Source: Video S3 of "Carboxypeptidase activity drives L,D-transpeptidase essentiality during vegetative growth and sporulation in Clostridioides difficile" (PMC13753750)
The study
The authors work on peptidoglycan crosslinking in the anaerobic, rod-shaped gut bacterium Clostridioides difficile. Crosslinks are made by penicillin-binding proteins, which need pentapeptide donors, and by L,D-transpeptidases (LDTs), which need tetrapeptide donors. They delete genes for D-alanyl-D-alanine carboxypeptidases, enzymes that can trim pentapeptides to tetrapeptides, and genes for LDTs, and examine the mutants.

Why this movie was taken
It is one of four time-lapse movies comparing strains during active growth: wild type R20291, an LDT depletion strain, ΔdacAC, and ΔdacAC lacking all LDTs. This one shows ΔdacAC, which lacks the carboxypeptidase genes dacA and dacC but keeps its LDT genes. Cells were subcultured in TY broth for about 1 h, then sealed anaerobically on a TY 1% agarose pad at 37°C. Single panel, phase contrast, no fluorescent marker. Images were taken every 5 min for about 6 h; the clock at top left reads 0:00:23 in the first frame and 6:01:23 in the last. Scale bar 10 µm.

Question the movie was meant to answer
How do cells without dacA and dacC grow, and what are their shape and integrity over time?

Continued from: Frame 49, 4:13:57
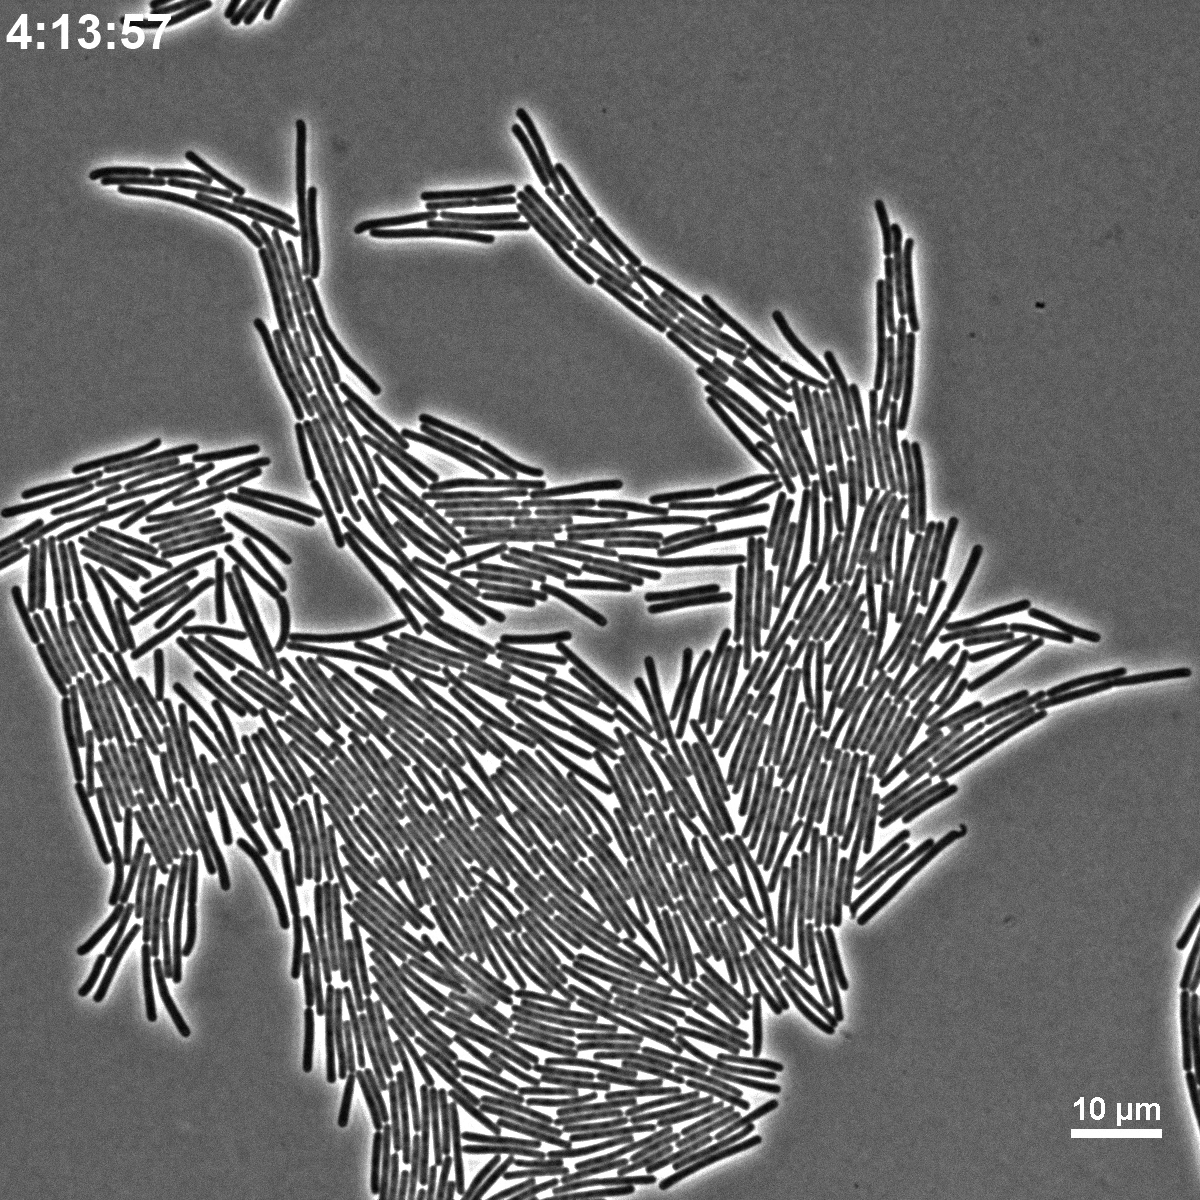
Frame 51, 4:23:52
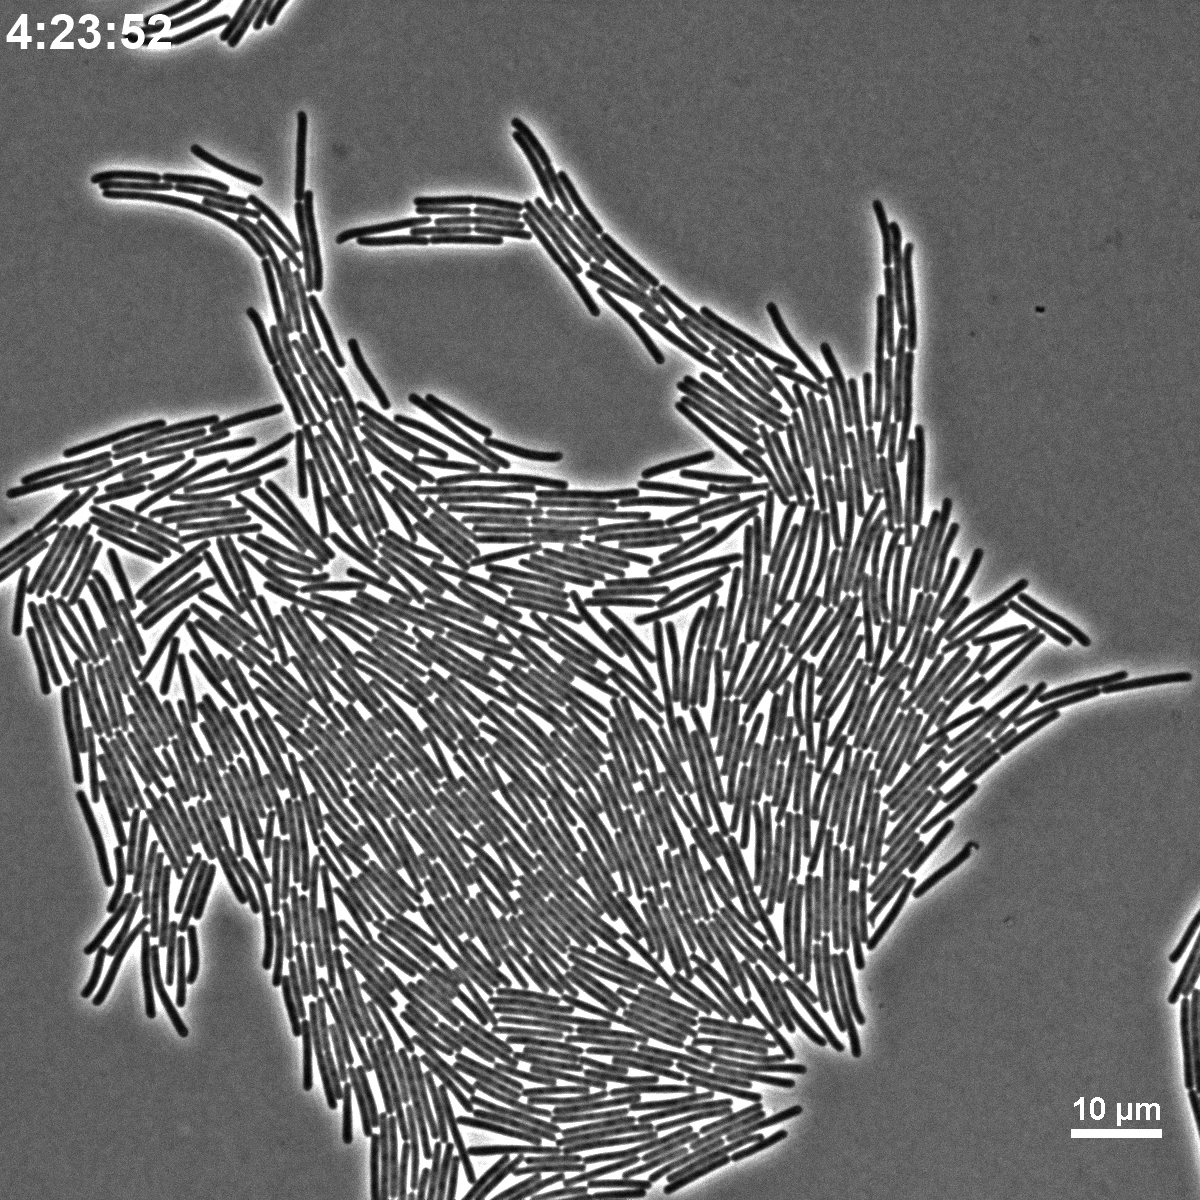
The mutant's growth closes both pockets within ten minutes, leaving only small gaps where files meet at steep angles. The lower colony advances into each pocket from below while the arched family and the column's flank fill from the other sides, and the loose pair in the right-hand pocket is swept into a rank. Stiff rods probably keep the alignment of their neighbours, so merged families retain distinct orientations instead of mixing freely.

Expansion also continues outward, with the column's foot advancing roughly 3–4 µm and the notch beside the left-hand family filling in. By contrast, several thin free arms barely extend. Much of their growth probably goes into sliding and shedding: one rod comes loose from the upper-left arm.

The hazy patch fades among intact rod outlines, so an early loss of integrity there now looks less likely. Even under this packing, rods stay narrow, separated at their poles and phase-dark, with no clear lysis or bulging.

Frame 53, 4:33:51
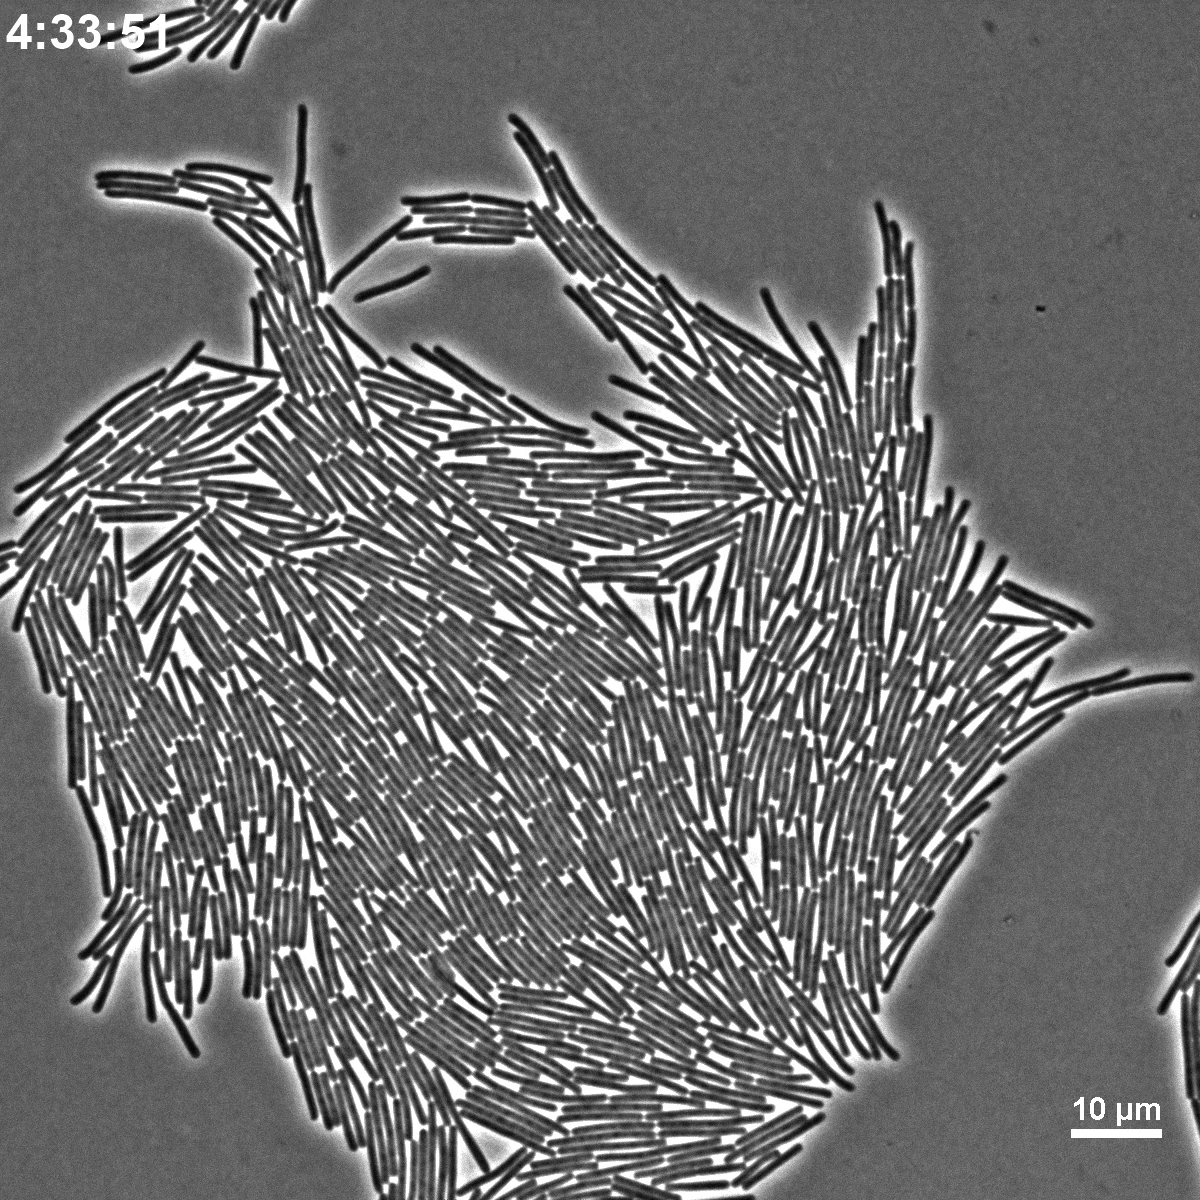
The mutant's sheet is still being driven outward from within, although its cells now grow more slowly. Packed ranks in the lower sheet expand by only about 5% in area per five minutes, a doubling time near 65–80 minutes against about 40 for the earlier free families, if packing stays constant. Nutrients or space are probably becoming limiting. The base of the arched family still advances about 5–6 µm into the open bay above it in ten minutes, more than a single 7 µm rod could add even at the earlier rate. Several ranks behind the edge must therefore still be elongating and pushing, although some sliding may contribute.

Jammed ends keep giving way at joints. The left-hand family's leading rods, pressed against the upper-left arm, fold into a peak by 4:28 and its edge domes upward, while the notch below that family largely fills. The upper family's leftward arm turns its end rods downward; by 4:33 one meets the upper-left arm, nearly enclosing the bay, and another lies free. The rod reported loose earlier now lies back alongside its arm, so that shedding was temporary.

Rods stay narrow, phase-dark and separated at their poles, without clear bulging or lysis.

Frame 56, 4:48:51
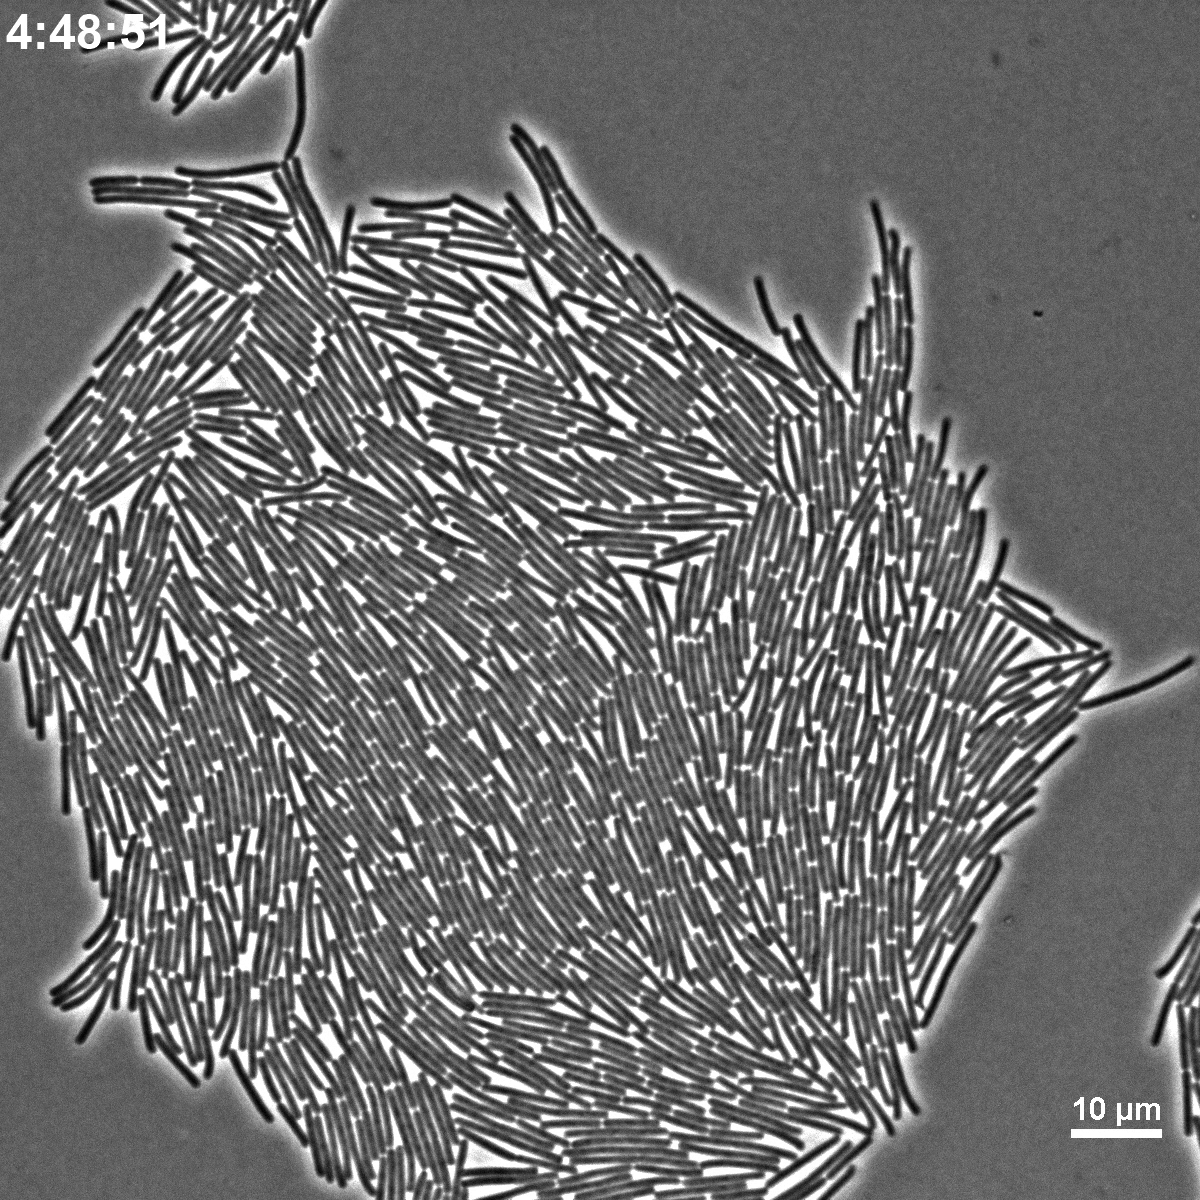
The mutant's sheet erases its open bay by growing into it from below and from the upper family's flank. The bay shrinks to a small triangle by 4:43 and is filled by 4:48. The loose rod is caught by the rising edge by 4:38 and drawn into its ranks, and the upper family's thin arm becomes the sheet's new border. The left-hand family also broadens along the upper-left arm, burying its base. Growth deep in the sheet probably still supplies the push, absorbing slender arms faster than they lengthen.

Two other edges show the same drive: the column's foot advances roughly 6 µm, and the right-hand fan catches up with its outer rod, whose far tip barely moves. The upper-left arm's tip reaches the neighbouring colony above, becoming a thin, bent bridge.

A few rods bend where families press together, yet they stay narrow and phase-dark. Without DacA and DacC, the wall still tolerates this crowding, with no clear lysis or bulging.

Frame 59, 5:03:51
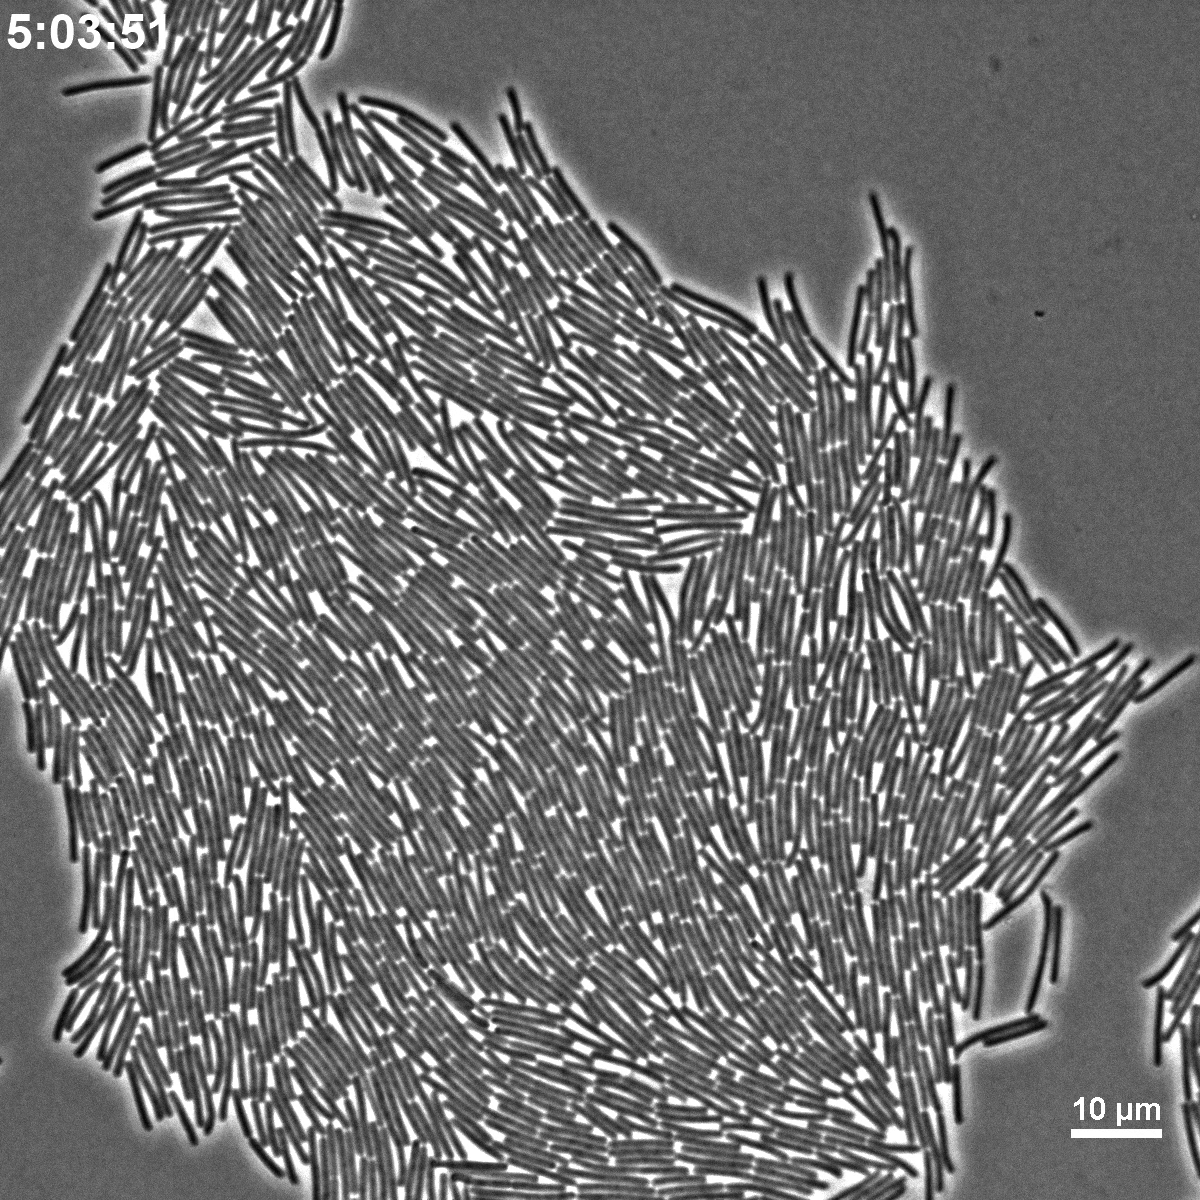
The mutant's sheet is still expanding from within, and it now joins the colony above. A gap between ranks near the upper-left junction is carried about 8 µm upward in fifteen minutes, while the edge beside it advances roughly 10 µm. Whole ranks are therefore moving, which supports my earlier view that growth deep in the sheet supplies the push. The thin bridge is overtaken from both ends, and by 5:03 it is a broad, cell-filled neck.

The lower right flank gives way abruptly after 4:58. A few outer rods swing off the edge and enclose an open pocket, with an angled break between two pairs. They probably buckled at joints between separated sisters as compression behind them was released. Meanwhile the right-hand fan overruns most of its outer rod, whose far tip again stays put.

Even after this sudden rearrangement, nearly all rods remain narrow, phase-dark and separated at their poles, and none bulges. One possible loss of integrity appears in the column: a hazy pale slot, one to two rods wide and about 6 µm long, is present by 4:58 where dark rods were packed five minutes before, and it persists. It could be the remains of a lysed cell or only a gap with out-of-focus material. Otherwise walls built without DacA and DacC appear to survive bending and jamming.

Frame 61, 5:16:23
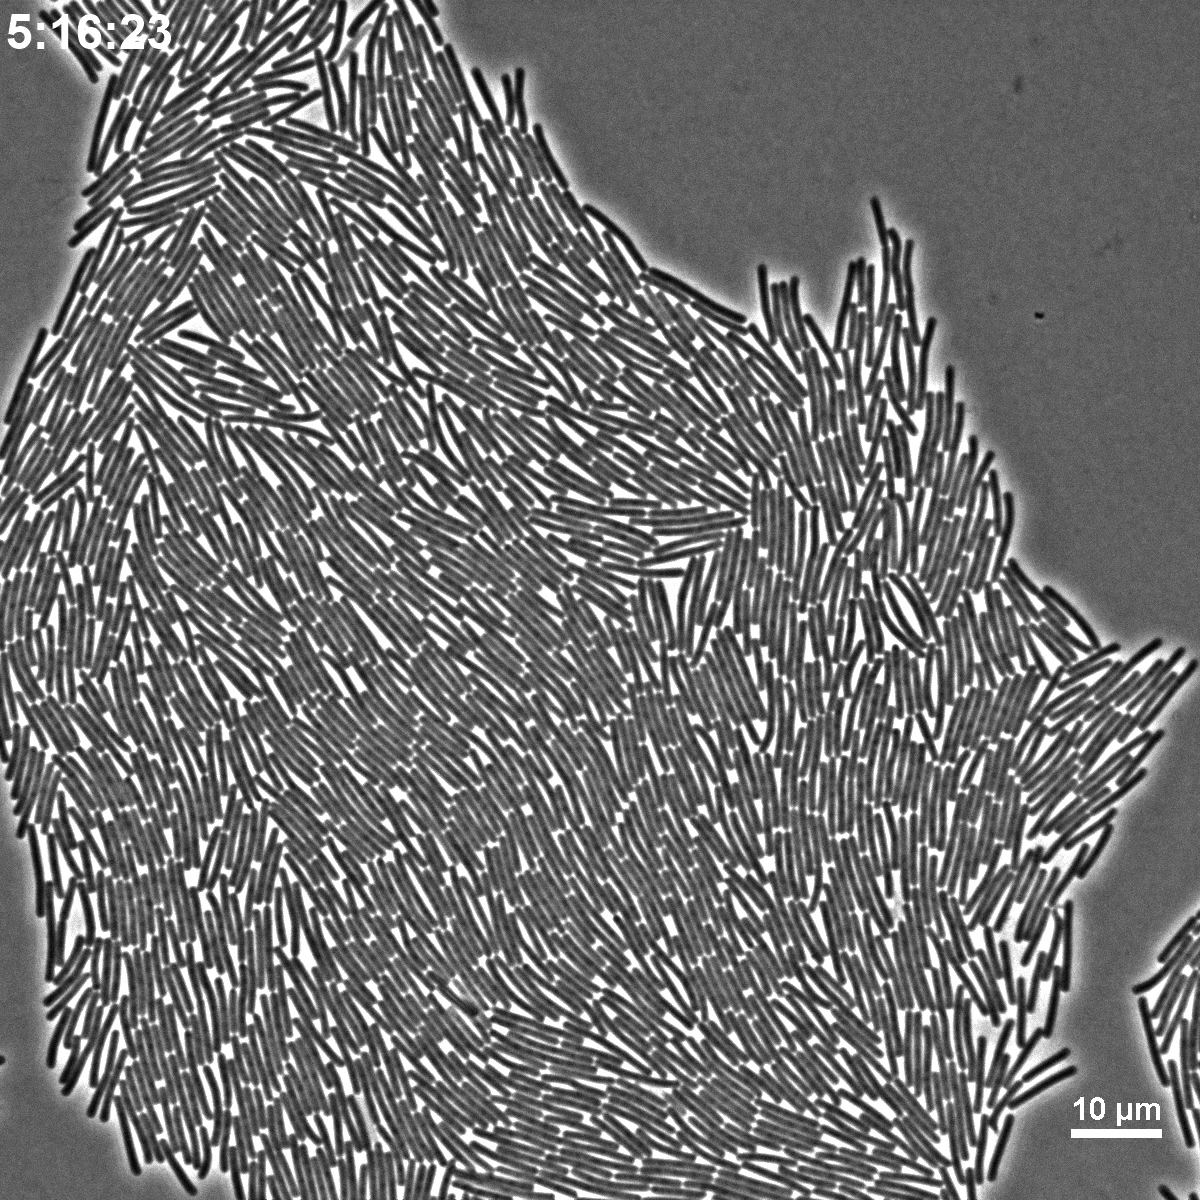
The mutant's sheet keeps expanding from within, fusing fully with the colony above. The upper border rises at least 10 µm in under thirteen minutes, leaves the field and closes the cleft beside the neck to a small triangle. The flank pocket reported last also fills: the detached pairs move little, while rods behind them grow and splay into the space, still more loosely packed than the interior. The right-hand fan now surrounds most of its outer rod, whose far tip again stays put.

Compression is visible within the column, where neighbouring rods bow apart around lens-shaped gaps. Their poles are probably pinned by neighbours, so elongation bends the sidewalls without visibly breaking them.

Rods remain narrow, phase-dark and separated at their poles, so division still accompanies growth. Pale haze in one column gap and a fainter smudge in the lower sheet could be cell remnants or out-of-focus material; neither shows clear lysis.

